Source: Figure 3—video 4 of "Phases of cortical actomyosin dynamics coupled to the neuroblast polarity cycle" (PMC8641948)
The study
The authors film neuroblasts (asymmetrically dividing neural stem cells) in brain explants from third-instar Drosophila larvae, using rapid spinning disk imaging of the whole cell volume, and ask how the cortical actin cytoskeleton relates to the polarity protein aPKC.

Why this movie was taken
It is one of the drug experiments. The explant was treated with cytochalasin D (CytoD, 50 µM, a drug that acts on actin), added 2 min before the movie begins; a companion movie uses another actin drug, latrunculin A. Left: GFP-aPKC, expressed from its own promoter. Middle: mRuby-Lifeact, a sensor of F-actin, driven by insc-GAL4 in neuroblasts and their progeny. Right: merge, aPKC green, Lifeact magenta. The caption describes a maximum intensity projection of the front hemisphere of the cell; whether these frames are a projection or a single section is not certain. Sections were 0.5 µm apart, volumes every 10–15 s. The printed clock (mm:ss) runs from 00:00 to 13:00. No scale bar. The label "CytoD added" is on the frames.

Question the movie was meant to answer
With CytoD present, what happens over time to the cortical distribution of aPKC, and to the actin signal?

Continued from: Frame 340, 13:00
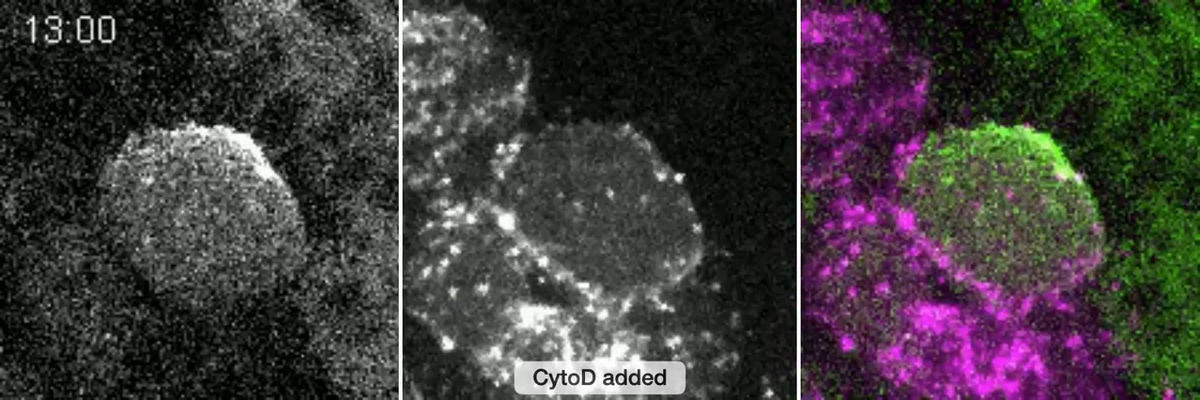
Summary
In dividing fly neuroblasts, aPKC is recruited to the apical membrane, and its gathering, retention and later dispersal there are linked to cortical actin (PMC6524966). CytoD blocks filament barbed-end growth. This neuroblast is already polarized two minutes into treatment (00:00), with a broad aPKC cap, F-actin puncta and a strong basal F-actin band. By 02:00 aPKC forms a crescent over the pole and one shoulder, which lasts throughout. Two central puncta drift slightly away from the cap by about 02:50; most others stay nearly fixed. Basal F-actin is beaded by 04:50 and dims by about half near 06:00. The contact with the large neighbour breaks into clumps around 07:00. F-actin beneath the cap holds until about 08:00, then thins to little above the cytoplasm by 12:00, while the basal rim partly recovers. At 13:00 the cell is more angular. Capped filaments probably gather into aggregates that the cell cannot rebuild into a meshwork. No movement of aPKC toward the pole, basal spreading or furrow is seen. Residual actin, with help from membrane and polarity-partner binding, may hold the cap while actin-driven transport is stalled.

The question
APKC stays asymmetric for all 13 minutes, neither gathering toward the pole nor dispersing to the basal cortex. Compare 02:00, 04:50, 09:10 and 13:00. It is not perfectly static: the shoulder arm strengthens against the cytoplasm up to about 10:00, and the flank beyond the pole dims from about 11:00. F-actin fragments and weakens but is not abolished, basally first and under the cap later. In the companion latrunculin movie, where the cortex loses nearly all F-actin, apical aPKC enrichment fades within about six minutes as the sides and basal cortex gain aPKC. In a companion untreated cell, aPKC gathers within about three minutes around nuclear envelope breakdown and disperses by about 11 minutes after it. The contrast suggests that actin dynamics move the cap and that some F-actin is needed to keep it. This movie alone shows one cell of unknown mitotic stage, without a pre-drug period or vehicle control, so lack of movement cannot be firmly attributed to CytoD. Other CytoD cells in the companion movies also keep their caps.

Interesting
1. A few aPKC spots away from the cap sit beside Lifeact puncta at nearly the same sites from 00:00 to about 12:30, while some of the brightest puncta carry none. That argues against bleed-through and suggests that polarity complexes stay clustered at particular cortical sites. Moderate confidence in the sites, low in the cause; test with single-colour controls, a Par-6 or Bazooka marker and FRAP.

2. F-actin under the cap outlasts the basal meshwork and then thins while aPKC stays. Apical aPKC may be slow to leave once its actin support declines, or very little actin may suffice. Moderate confidence in the order, since focus may differ across the cell; test by adding latrunculin after CytoD and following aPKC.

3. The neuroblast's outline becomes angular, including where it faces the large neighbour and at the shoulder, where F-actin foci gather late. Uneven cortical tension or neighbour pressure could cause this. Moderate confidence in the shape, low in the cause, because flattening reversed earlier; test with full volumes, laser ablation of the cortex and drug washout.

